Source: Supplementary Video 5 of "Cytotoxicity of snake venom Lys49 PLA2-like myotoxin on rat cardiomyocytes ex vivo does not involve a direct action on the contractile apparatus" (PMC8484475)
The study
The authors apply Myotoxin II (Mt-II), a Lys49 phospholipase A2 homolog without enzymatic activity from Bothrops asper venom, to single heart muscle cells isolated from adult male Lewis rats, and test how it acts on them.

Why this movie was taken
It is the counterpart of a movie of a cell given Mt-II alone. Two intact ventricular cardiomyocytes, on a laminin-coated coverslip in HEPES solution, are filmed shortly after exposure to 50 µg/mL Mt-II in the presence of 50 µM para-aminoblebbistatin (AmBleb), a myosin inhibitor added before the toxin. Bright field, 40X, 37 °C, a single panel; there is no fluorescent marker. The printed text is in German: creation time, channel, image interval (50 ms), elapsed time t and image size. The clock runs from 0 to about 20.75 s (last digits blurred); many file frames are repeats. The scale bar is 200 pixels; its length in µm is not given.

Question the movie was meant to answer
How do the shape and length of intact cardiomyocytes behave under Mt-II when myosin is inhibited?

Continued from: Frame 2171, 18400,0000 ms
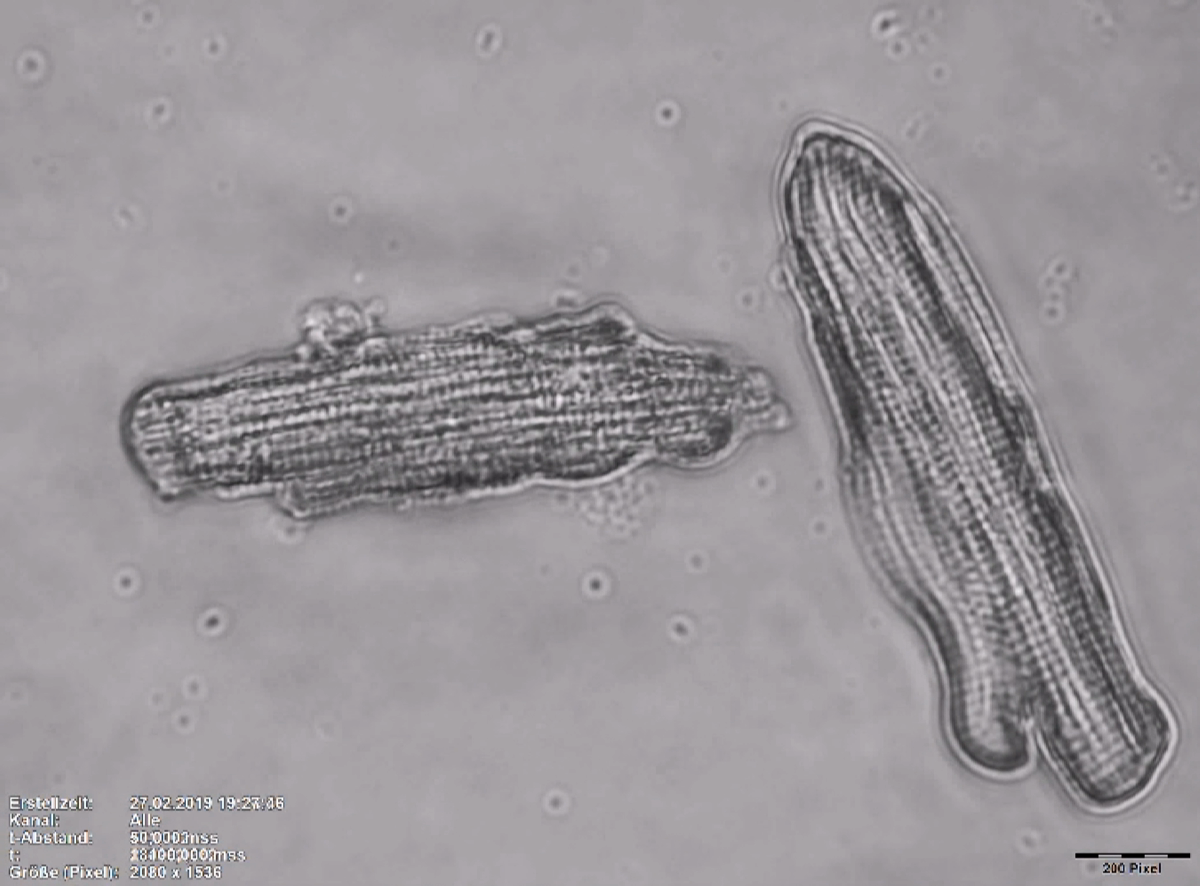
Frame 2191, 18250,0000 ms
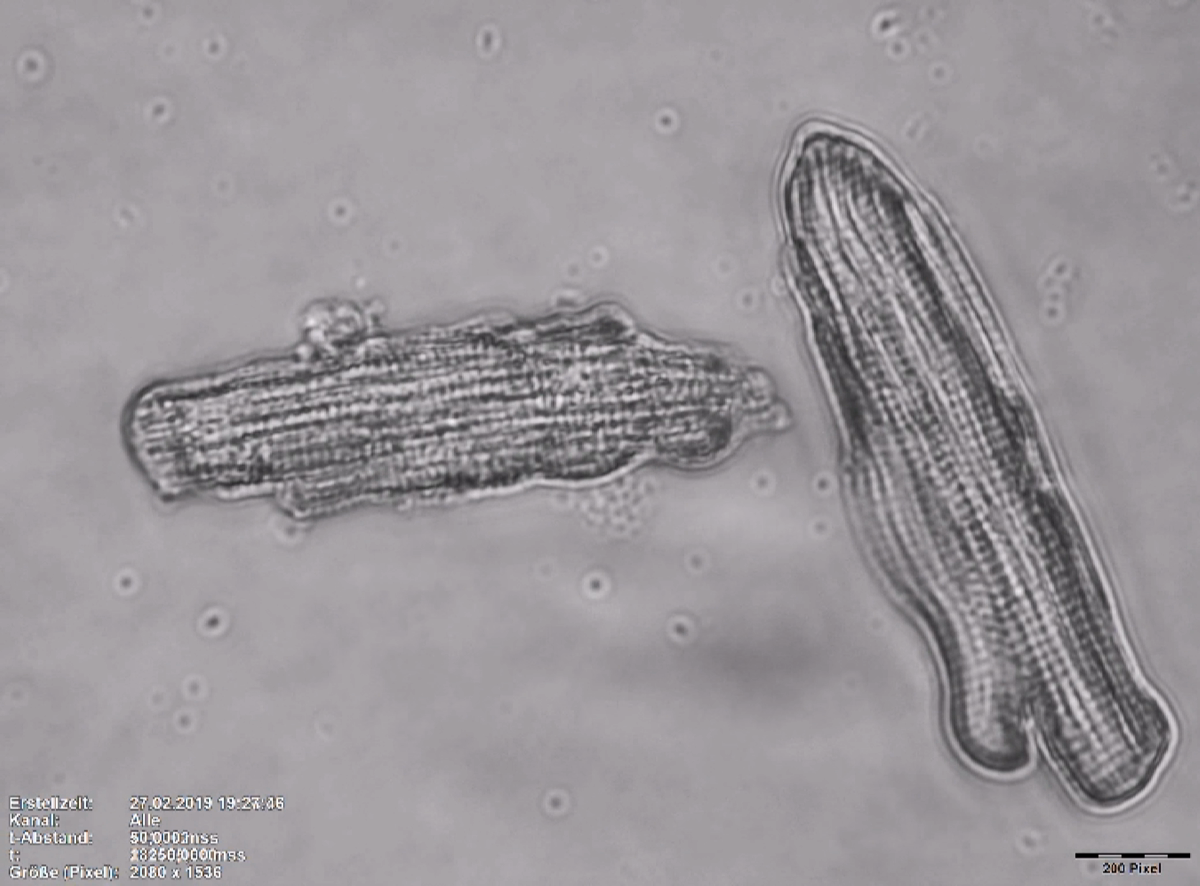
Neither cardiomyocyte visibly changes length over this step of about 0.15 s. At the recent pace the abutting cell would shorten by only about 0.1%, too little to see, so the slow contraction may simply be continuing.

The abutting cell's tip lobes, flank step and striations hold their places, with no abrupt shortening or recoil. An uninhibited rat myocyte at 37 °C would usually shorten markedly within 150 ms of a stimulus, so no twitch rides on the slow contracture. Over the 0.35 s since 17,900 ms the cell has not sprung back either, so something probably still opposes its elastic recoil. Calcium-activated cross-bridges escaping AmBleb or rigor bridges both remain possible. The lobes have not enlarged, and the forked cell stays relaxed.

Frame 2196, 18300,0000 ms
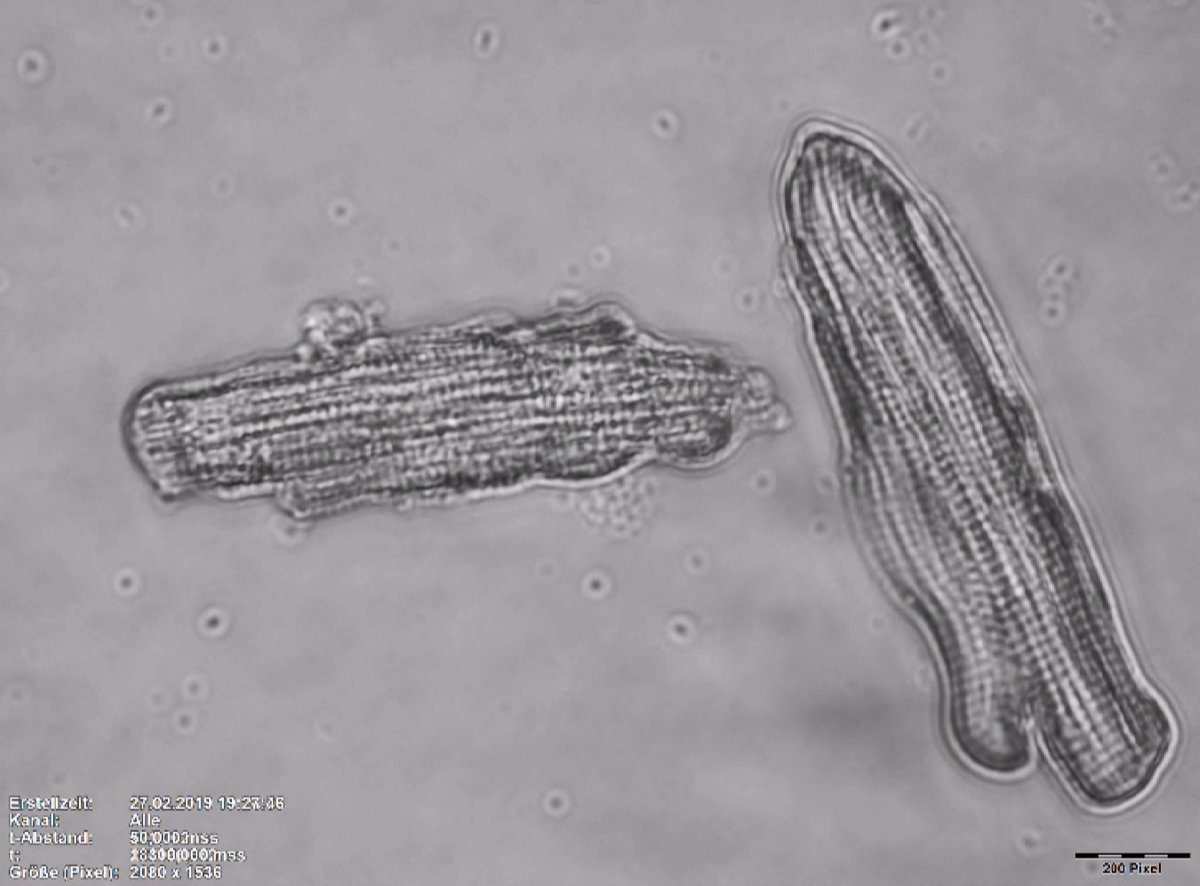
Neither cardiomyocyte visibly changes length over this 50 ms step. The contracting cell keeps its tip lobes, flank step and striations in place. At its recent pace each end would creep only a few hundredths of a percent of cell length, so this stillness does not mean the slow contracture has stopped. It rules out only a fast event, such as a sudden twitch or an elastic snap-back, and leaves calcium-activated cross-bridges escaping AmBleb and rigor equally possible.

The forked cell stays relaxed, with its cleft and sarcomere register unchanged. A small round body beside its flank disappears and a tiny speck shows on its margin further along. The sarcolemma does not bulge at either place, so these are probably bath particles moving through the focal plane, not blebs or shed vesicles. The cell therefore still gives no visible sign of Mt-II damage, though a small leak would not show.

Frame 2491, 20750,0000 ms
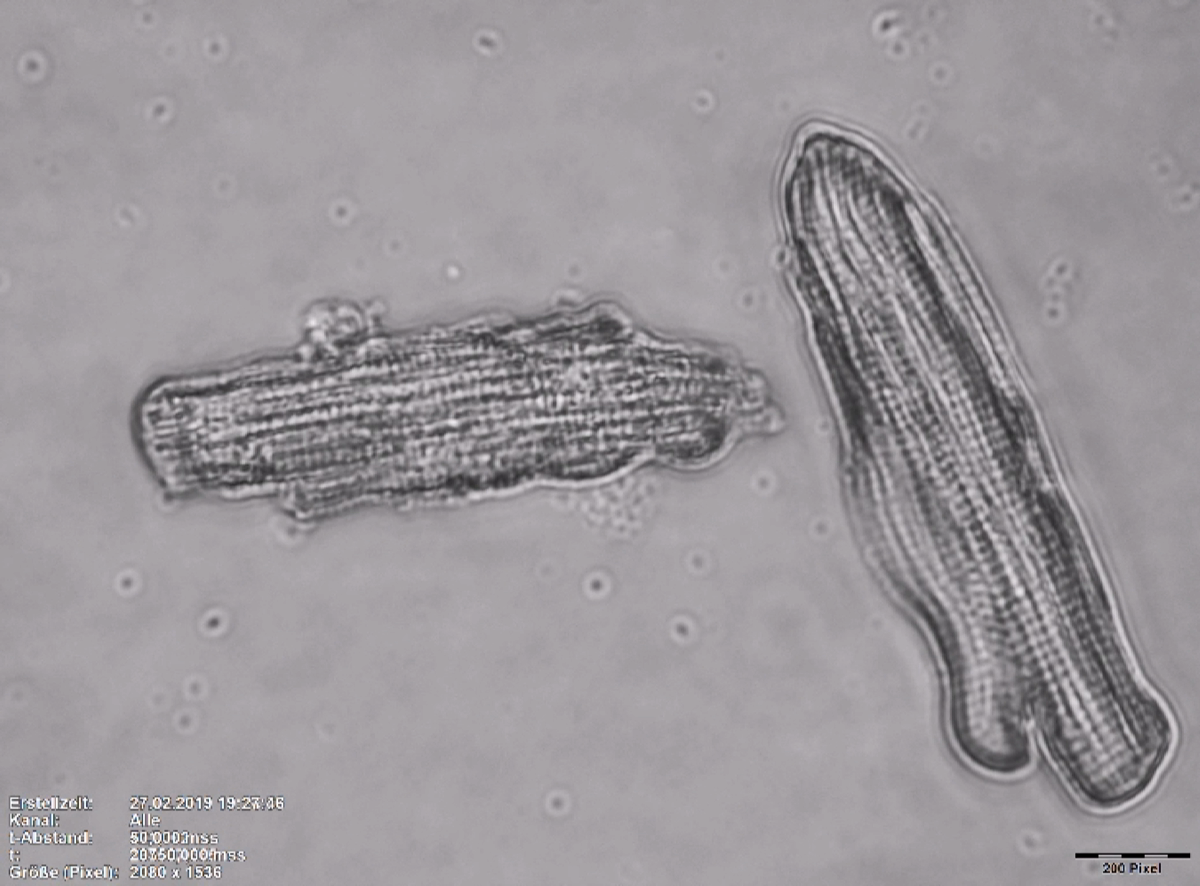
The abutting cardiomyocyte is still contracting, but its pace has fallen. Over 2.45 s its striated length drops by a little over 1%, about half a percent per second against about 1.5% per second at its fastest around 8 to 11 s. Almost all of this is near the two ends; the middle sarcomeres no longer shorten measurably. The lobes move inward with the tip without enlarging, which fits tethered, slack sarcolemma better than swelling. The free end has swung back close to its original line.

The cell ends with its striated length about 18% shorter than at the start, its outline about 15% shorter and its middle about 10% wider. That is nearly the change expected at constant volume if its thickness grew equally, so this is contraction and not shrinkage. It is still a rod: striations remain in the middle, fainter and closer together by nearly a fifth.

Sustained, weak cross-bridge force despite AmBleb, from calcium leak or rigor, remains the likeliest cause. The forked cell never visibly shortens. Without a calcium marker, Mt-II's leak cannot be measured here.

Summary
In cardiomyocytes, calcium lets myosin pull on actin and shorten the sarcomeres. Mt-II should threaten this control by making the sarcolemma leak, while AmBleb should keep myosin weakly bound and uncouple calcium from force.

Both cells were still for about the first 2 s, with steady striations and no twitch. The abutting cell then began to shorten very slowly from both ends: about 0.5% by 3.4 s, 1.5% by 5.5 s, 4% by 8 s and 8% by 10.7 s. Its middle sarcomeres led and levelled off near 16% shortening by about 16 to 18 s, while the ends caught up later. Until about 12 s its fine processes stayed on the neighbour; they then released, and rounded lobes formed at that tip and travelled inward with the cell.

By 20.75 s its striated length was about 18% shorter, its outline about 15% shorter and its middle about 10% wider, with striations still visible there. The forked cell kept its length within about 0.2% throughout. Weak, sustained cross-bridge force is the likeliest cause, driven by calcium leak or by rigor.

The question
Largely answered for this short window: neither cell hypercontracted. One kept its length and shape for 20.75 s; the other shortened slowly, remaining a striated rod. The frames at 0 and 900 ms show both at rest, 8,050 ms shows the shortening clearly, and 17,900 and 20,750 ms show it well advanced beside an unchanged neighbour.

The paper's toxin-only movie (Supplementary Video 4) shows the contrast. That cell lay still for about 6 s, then collapsed within about half a second into a granular mass without visible striations. This supports the authors' description that the myosin inhibitor precludes hypercontraction, but AmBleb did not abolish shortening here. Exposure time before each recording is not shown, each movie holds only one or two cells, and there is no AmBleb-only control or calcium or membrane-integrity signal.

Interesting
1. Neighbouring cells in one bath responded differently. The same spread is seen without AmBleb: in Supplementary Video 1 some cells collapse while others are still rods, and with another viper phospholipase the time to hypercontracture varied more than twofold between rat cardiomyocytes (PMC13705572). The shortening cell may have a leakier membrane, weaker calcium handling or less inhibited myosin. The difference is certain, its cause unknown. Test: score many cells with a calcium indicator and a membrane-impermeant dye, with AmBleb alone as control.

2. Shortening was slow and sustained, began mid-cell and spread to the ends over several seconds, despite AmBleb. In skinned rabbit fibres AmBleb up to 50 µM clearly reduces force at saturating calcium (PMC10499977), so a remnant of calcium-activated cross-bridges is plausible; ATP-depletion rigor is another. I am confident it is true contraction, because sarcomere spacing fell as the cell widened, but not of its trigger. Test: vary AmBleb dose and external calcium, and record calcium, ATP and sarcomere length along the cell.

3. Rounded lobes appeared once the tip released its neighbour and then moved inward with the myofibrils. They may be slack sarcolemma tethered at a former intercalated-disc region, membrane torn at the contact, or local toxin damage. I have moderate confidence in tethering and low confidence in damage, since focus changed. Test: image labelled sarcolemma, costameres and fluorescent Mt-II in three dimensions.

